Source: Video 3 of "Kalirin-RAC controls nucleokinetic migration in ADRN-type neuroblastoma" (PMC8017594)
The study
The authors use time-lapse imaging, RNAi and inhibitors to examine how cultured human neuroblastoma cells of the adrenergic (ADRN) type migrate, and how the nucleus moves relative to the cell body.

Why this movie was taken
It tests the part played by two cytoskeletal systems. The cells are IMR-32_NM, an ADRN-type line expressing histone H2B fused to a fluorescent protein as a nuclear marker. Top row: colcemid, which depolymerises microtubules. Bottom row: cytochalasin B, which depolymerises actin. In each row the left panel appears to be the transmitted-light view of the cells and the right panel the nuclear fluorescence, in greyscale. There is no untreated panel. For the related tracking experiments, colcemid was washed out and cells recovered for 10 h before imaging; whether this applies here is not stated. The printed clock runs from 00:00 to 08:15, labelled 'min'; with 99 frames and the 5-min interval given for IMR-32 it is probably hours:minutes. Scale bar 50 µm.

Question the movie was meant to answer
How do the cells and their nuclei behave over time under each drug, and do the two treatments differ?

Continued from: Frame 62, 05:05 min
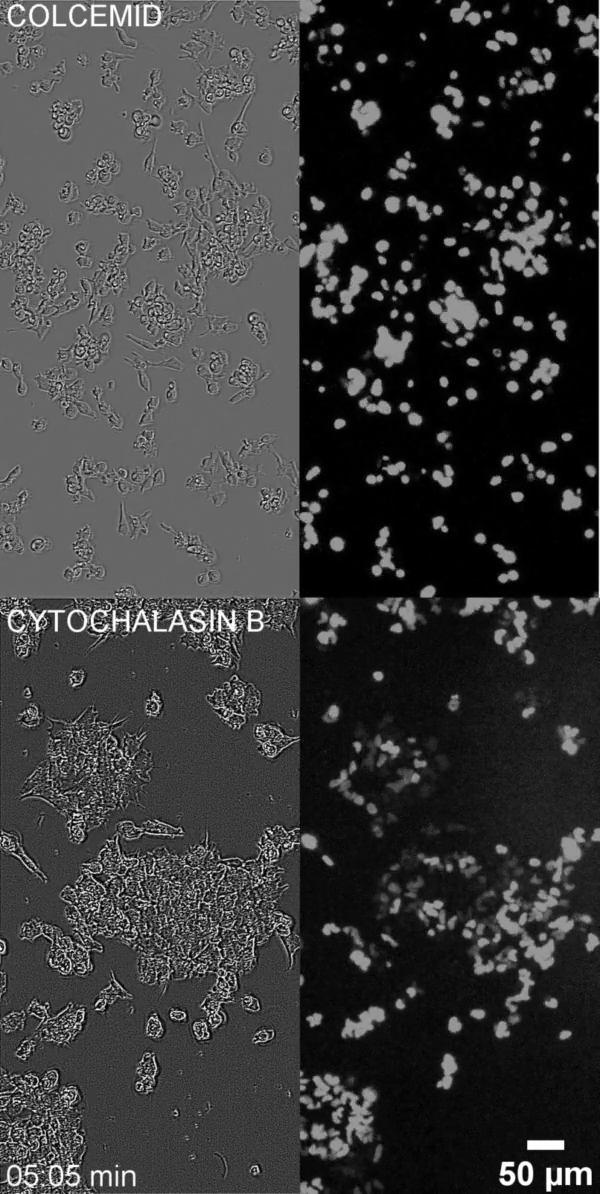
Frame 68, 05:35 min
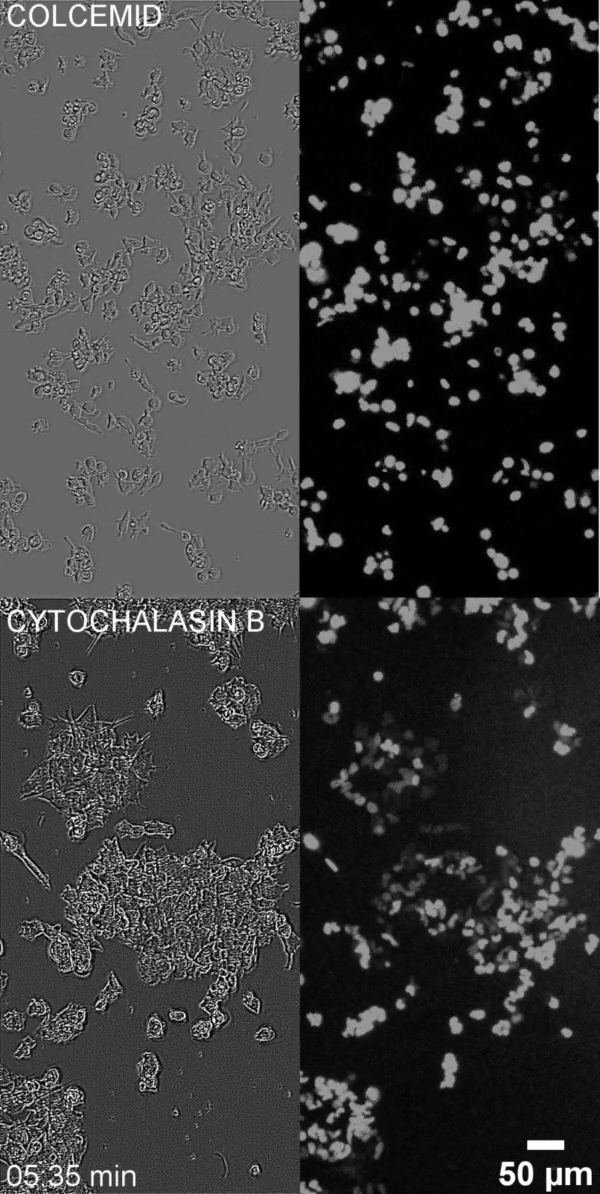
The colcemid cells keep pulling clusters apart and drawing them together, with nuclei carried along. Above the central masses, a row of nuclei first strings out, then gathers within about 10 minutes into a compact group beside neighbouring nuclei. On the left, the hook-shaped band separates into a rounded clump and a curved remnant. The dense left central mass rounds up, then becomes two-lobed. Stretching followed by gathering fits actomyosin tension transmitted through cell contacts. Several slender H2B-positive bodies also appear briefly between these groups; they could be nuclei deformed while passing through narrow spaces, or chromatin fragments. The ring-shaped H2B body remains nearly still, favouring a non-motile or dying cell, without proving it.

The cytochalasin islands again stay in place with little nuclear rearrangement. The smaller island now bears prominent spikes, while the spindle cell between the islands shortens slightly. These spikes could be microtubule-supported extensions, residual actin protrusions or retraction fibres; they produce no visible net advance of the island.

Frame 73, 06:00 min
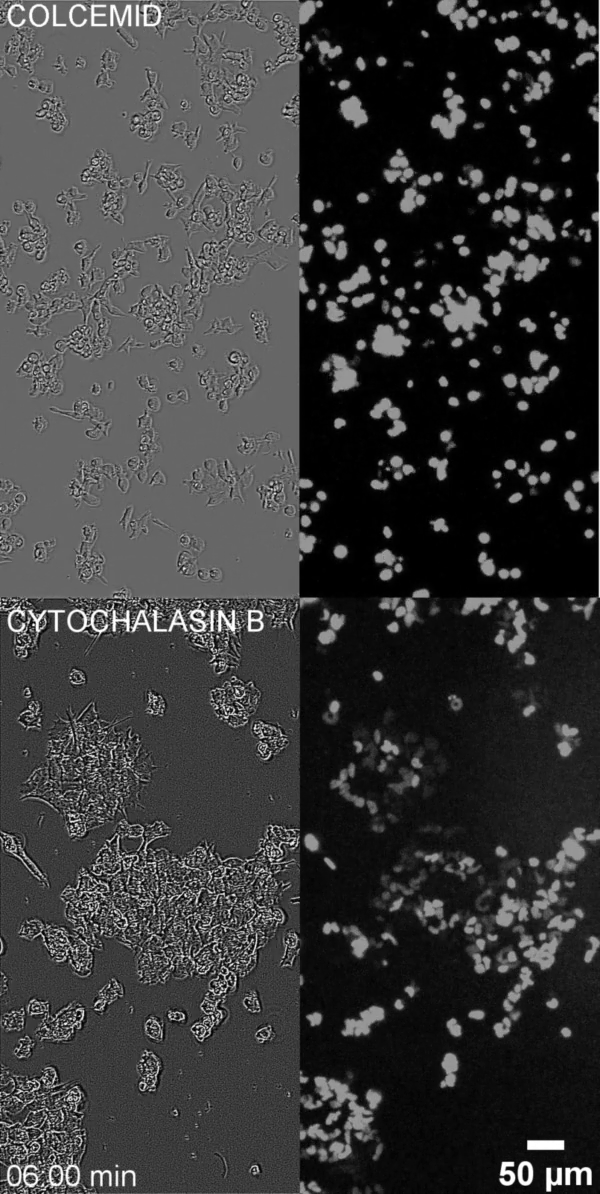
The colcemid cells keep exchanging neighbours, and clusters that split can re-form quickly. The mass below and left of the dense central mass parts into two groups of nuclei within about 5 minutes, rejoins by 05:50 and is compact by 06:00. Just beneath, loose nuclei gather into an arc, while the lower right cluster opens from one mass into separate nuclei. Closing and opening in adjacent clusters at once argues for local actomyosin pulling and changing adhesion, not field-wide contraction. A spindle cell below the centre appears to have shortened, yet nearby nuclei hardly move, so cell shape and nuclear transport again need not go together. The ring-shaped H2B body still does not travel.

The cytochalasin islands hold position, with most nuclei in nearly the same pattern. The cell between them, separate for most of the interval, now appears joined to the main island's upper margin. Its faint nuclear signal shows no clear advance, so edge extension from either side, using residual actin or microtubules, probably made this contact. The smaller island also loses some spikes.

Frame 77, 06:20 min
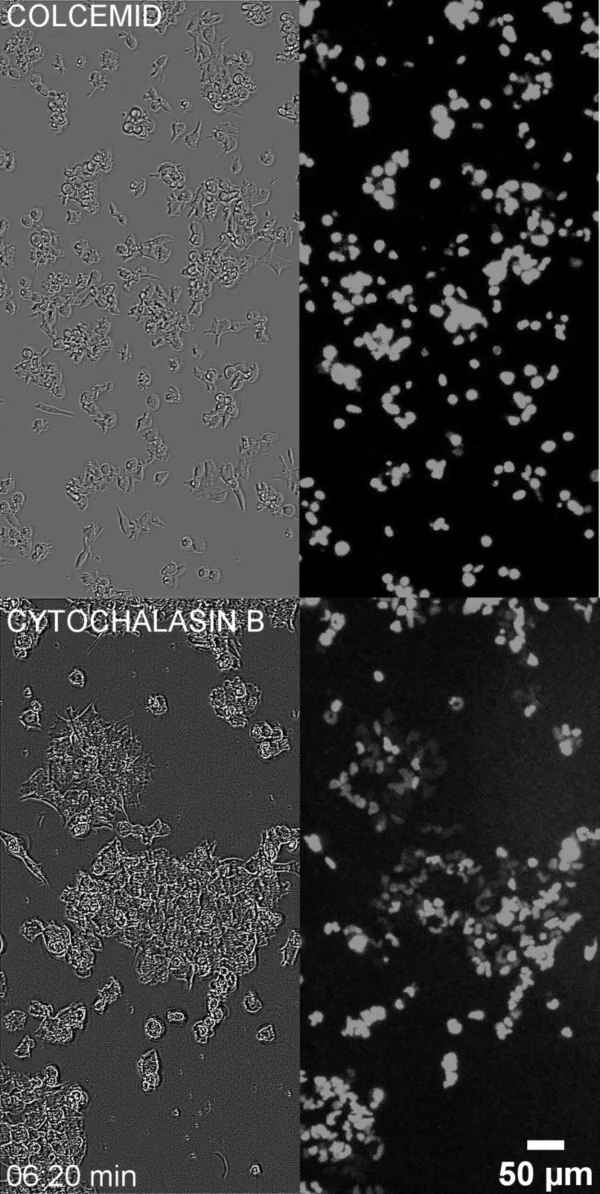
The colcemid cells keep moving in groups, with nuclei travelling with them. Near the bottom of the field, a cluster of nuclei shifts by roughly 30-40 µm. Behind it lies a slender cell or process without a clear nuclear signal, perhaps a stretched rear or a weakly H2B-expressing cell. Actomyosin contraction could pull nuclei forward this way, though recovered microtubules remain possible. The mass below and left of the dense central one loosens within about 10 minutes into a branched group with a gap and stays open. The arc beneath fuses by 06:05, then reopens by 06:20, while two upper groups of nuclei join. Contacts therefore remain reversible. The ring-shaped H2B body again stays put.

The cytochalasin islands and most of their nuclei hold position. The cell between the islands now looks less joined to the main island and lies against the smaller one, so the contact noted at 06:00 was probably temporary. Edge remodelling thus continues without island transport, although cohesion may contribute to this restraint.

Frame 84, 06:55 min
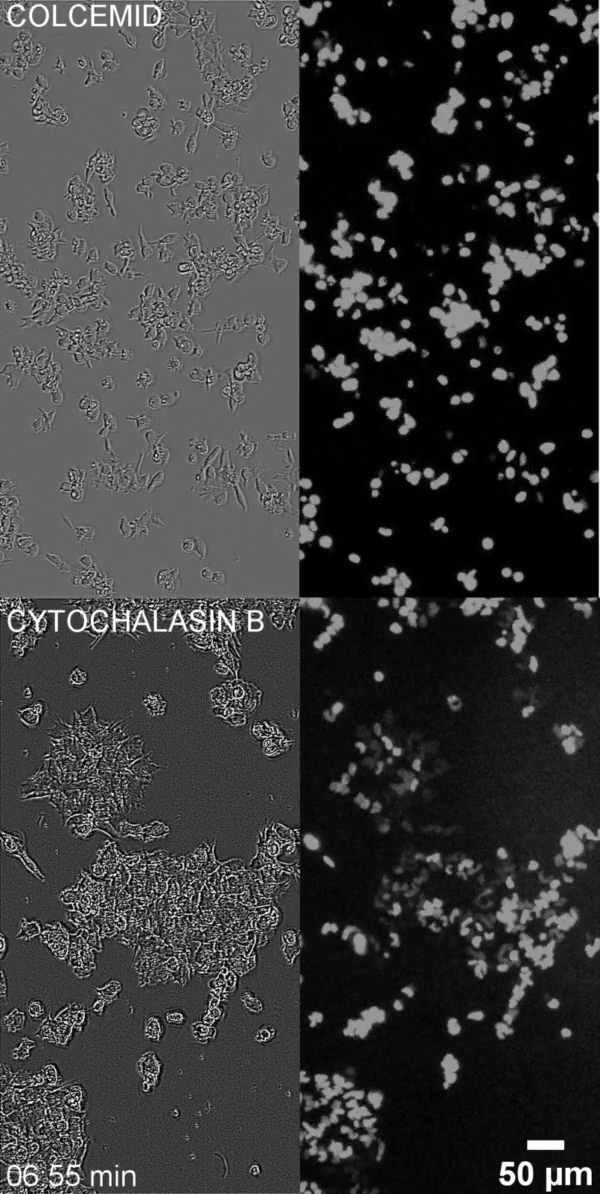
The colcemid cells keep opening and closing contacts, and their nuclei are carried along with the changing groups. The right-hand dense mass forms a ring around a gap at 06:25-06:30, closes by 06:40, then divides into two lobes that lie against each other by 06:55. The mass below and left of the central one had stayed open, but its gap now closes. Neighbouring groups still change out of step, which again favours local actomyosin tension and adhesion. Low on the right, several cells are now elongated side by side, so cells can still become spindle-shaped. A slender H2B streak between groups appears around 06:40 and is gone by 06:55, too briefly to establish nuclear transport. The ring-shaped body remains in place.

The cytochalasin islands keep their positions and most of their nuclear pattern. The smaller island has prominent spikes again, and a process from its lower tip lies along the cell between the islands; a faint nucleus elongates and shifts roughly 15 µm into it, while the cell it touches ends no longer than before. Near the top of the field, another group sends a thin process to a rounded group, with its leading nucleus elongated behind it. Residual actin or microtubules could support these extensions, but nuclei follow only over short distances and the islands do not move.

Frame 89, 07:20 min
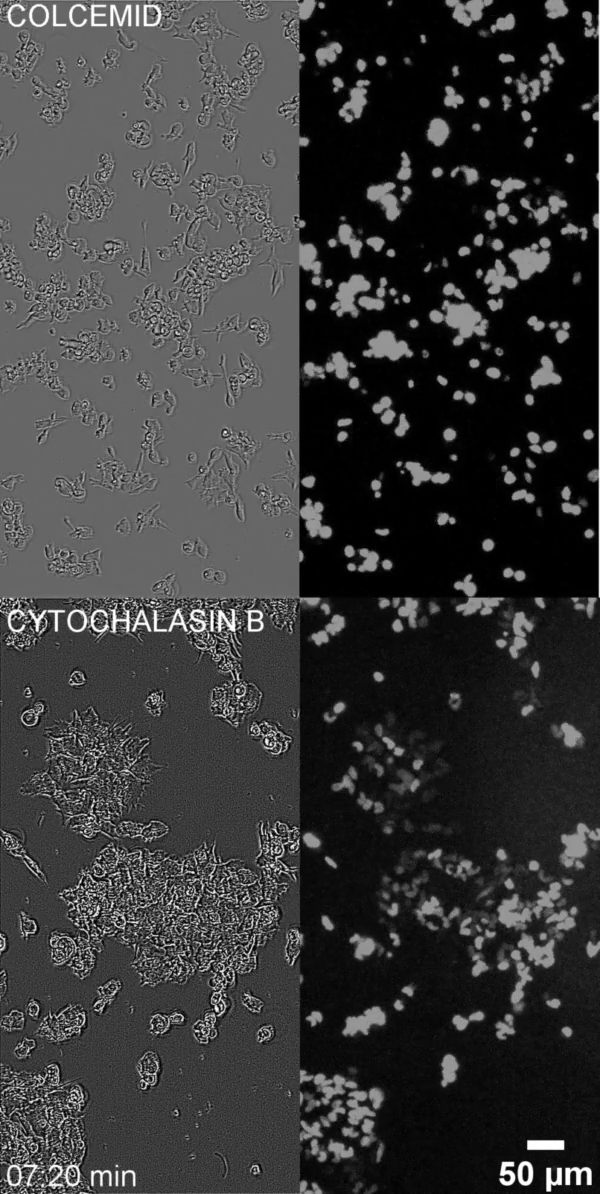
The colcemid cells keep rebuilding their groups, and nuclei shift with the changing contacts. The two lobes of the right-hand dense mass, touching at 06:55, part within about 5 minutes; one then compacts while the other loosens into smaller groups. Lower right, a chain of nuclei breaks apart by 07:05, then fuses into a roughly triangular mass by 07:15. Near the top of the field, an elongated mass rounds up. Compaction beside loosening again fits local actomyosin tension working against cell-cell adhesion. The mass below and left of the central one stays closed, so some contacts outlast others. The ring-shaped H2B body still has not moved.

The cytochalasin islands and most of their nuclei keep their arrangement. At the main island's lower left, the small cell beside the attached group loses its linking process and looks rounder, with little nuclear displacement. Below the main island, two rounded cells come into contact at about 07:10, and at its upper right the attached group raises several long, parallel spikes. Residual contractility or lost adhesion could explain the rounding, and microtubule bundles or residual actin the spikes; edge remodelling again brings little transport.

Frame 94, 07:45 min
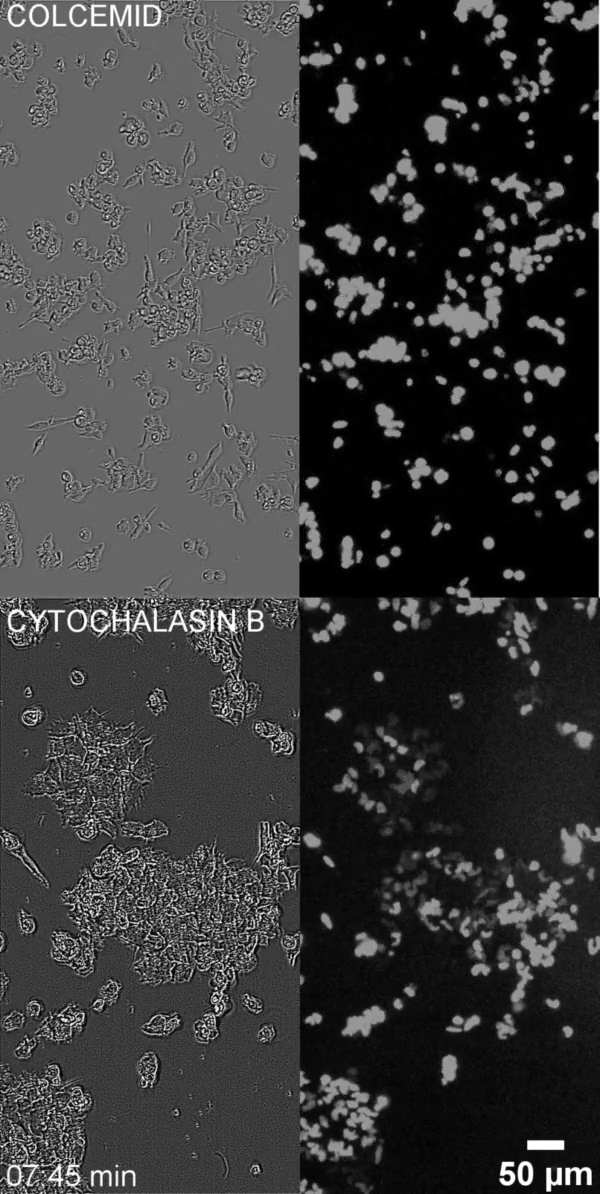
The colcemid cells mainly loosen over this interval, but some of the nuclei leaving one group are taken up by another. The compact lobe of the right-hand mass opens into separate nuclei, while nuclei from its looser neighbour gather into a column and shift roughly 30-40 µm, ending against the dense central mass. The lower right triangular mass stretches by 07:35, then splits into separate nuclei; the left-hand mass opens into an arch. The mass below and left of the central one stays compact. Separation beside joining suggests that cells pull on whichever contacts hold, probably through actomyosin. The transfer also shows nuclei covering real distance under colcemid, though recovered microtubules could contribute. The ring-shaped H2B body still does not travel.

The cytochalasin islands and most of their nuclei keep their arrangement. Below the main island, the two rounded cells that met earlier become one tapered body, and their nuclei rearrange with it: nuclear signals first meet in a branched shape by about 07:30, then lie as two elongated bars beside a round nucleus by 07:45. Nuclei therefore shift and change shape over perhaps 10-15 µm, but the pair does not migrate. Island cohesion still limits the comparison.

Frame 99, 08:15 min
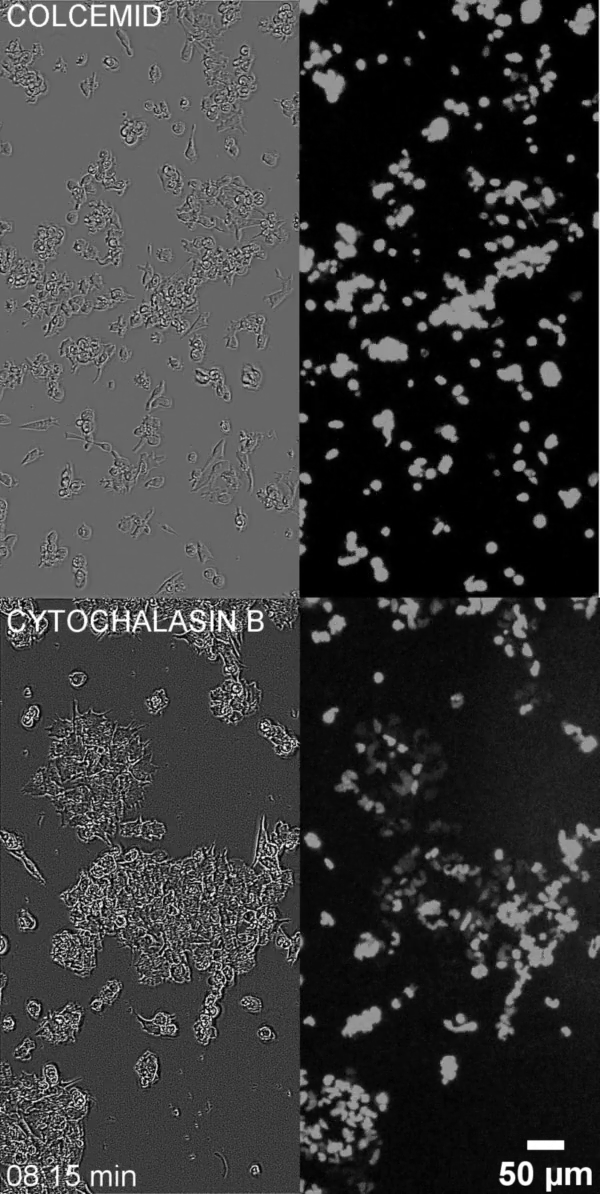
The colcemid cells go on remodelling their contacts and carrying nuclei along, now in a more clustered field. The loose right-hand group compacts into a row by 07:55, and nuclei beside the central mass bridge the gap by about 08:00, leaving a diagonal band at 08:15. Low on the right, a rounded cell leaves its group along a spindle cell, its nucleus covering about 40 µm in 10 minutes, then sliding part of the way back. A thin H2B streak between upper right groups lasts at least 20 minutes, perhaps a stretched nucleus or chromatin bridge. The ring-shaped body stays put.

The cytochalasin islands again hold position. The spikes at the main island's upper right draw into one taller spike, and nuclear signal lengthens into its base. The tapered pair below bends and puts out a thin arm as its two nuclear bars meet in one curve.

Overall, nuclei outside dense masses move further under colcemid (about one in five shifts more than 10 µm in 30 minutes) than under cytochalasin B (about one in thirty), supporting an actin-led mechanism. Crowding, incomplete drug action, possible microtubule recovery and the missing control keep this provisional.

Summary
IMR-32_NM neuroblastoma cells move by extending and retracting edges, pulling on neighbours and carrying nuclei along, probably through actomyosin. Microtubules could support processes and nuclear transport.

Under colcemid, cells and nuclei regrouped throughout the roughly eight hours (clock read as hours:minutes). Clusters split and re-formed within 5-30 minutes, neighbouring ones often out of step. One nucleus left a dense mass in a thin spindle cell, stretched to about 30 µm, then became compact and travelled back (03:10-04:40). Groups of nuclei shifted 30-40 µm (06:20, 07:45), and a rounded cell left its group by about 40 µm in 10 minutes (07:55). The net result was gathering: nuclei merged in large groups rose from about a third to about half of the nuclear area.

Under cytochalasin B, the large islands kept their positions and much of their nuclear arrangement. Activity was mainly marginal: spikes came and went, the chain below the main island shortened by 02:05, and the lower-left group split at about 02:50. One spindle cell showed a nuclear step of about 35 µm in 20 minutes (03:55-04:15), and nuclei shifted about 30 µm during compaction near 05:05, so neither treatment stopped movement completely.

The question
The movie answers this partly. The treatments do look different: among nuclei that could be followed outside dense masses, the median shift in 30 minutes was about 4 µm under colcemid and 2.5 µm under cytochalasin, and about 20% against 3% moved more than 10 µm. Well-separated nuclei showed the same trend, so island cohesion is not the whole reason, though the gap narrowed. Under cytochalasin, edges often changed with little nuclear advance.

This supports a larger role for actin in moving both cell body and nucleus, without excluding microtubules. In the study's Video 1, untreated cells of this line moved about 10 µm in 30 minutes, and roughly 40% of separable nuclei were more than twice as long as wide, against 5-10% under either drug. Both drugs may therefore slow cells and reduce nuclear elongation, but that is another field at another density. In glioma cells too, disturbing either polymer reduced cyclic movement, to a degree that depended on the cell line (PMC3972233). Unequal crowding, unverified polymer loss and possible microtubule recovery after washout still limit the comparison, and merged nuclei cannot be tracked individually.

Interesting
1. Colcemid clusters gather without dispersing. This could mean that microtubule loss raises contractility: in other cells, depolymerisation releases GEF-H1 and activates RhoA (PMC7399486). The gathering is measured, the cause speculative. Test: compare with untreated cells at matched density, image myosin activity, and add a ROCK inhibitor.

2. Cytochalasin-treated cells round or compact while spikes persist. The isolated triangular cell loses its corners by 03:10, and the upper part of the lower-left group joins the main island after 05:05 while its lower part stays apart. Loss of adhesion with remaining tension could do this, and spikes could be microtubule-filled: fibroblasts in cytochalasin B keep fine processes packed with microtubule bundles (PMC4847871). The shape changes are moderately certain. Test: live actin and tubulin reporters, with combined drugs.

3. Some H2B shapes are unusual. Two thin streaks under colcemid (01:25, 03:40) were nuclei stretched inside narrow cells that later became compact; the later streaks, a persistent ring-shaped body, and curved or ring-like nuclei under cytochalasin, such as in an isolated cell at 06:20, remain unexplained. Chromatin bridges, mitotic defects or dying cells are possible. Confidence is high for the two streaks, low for the rest. Test: confocal imaging with lamin, phospho-H3 and caspase markers.

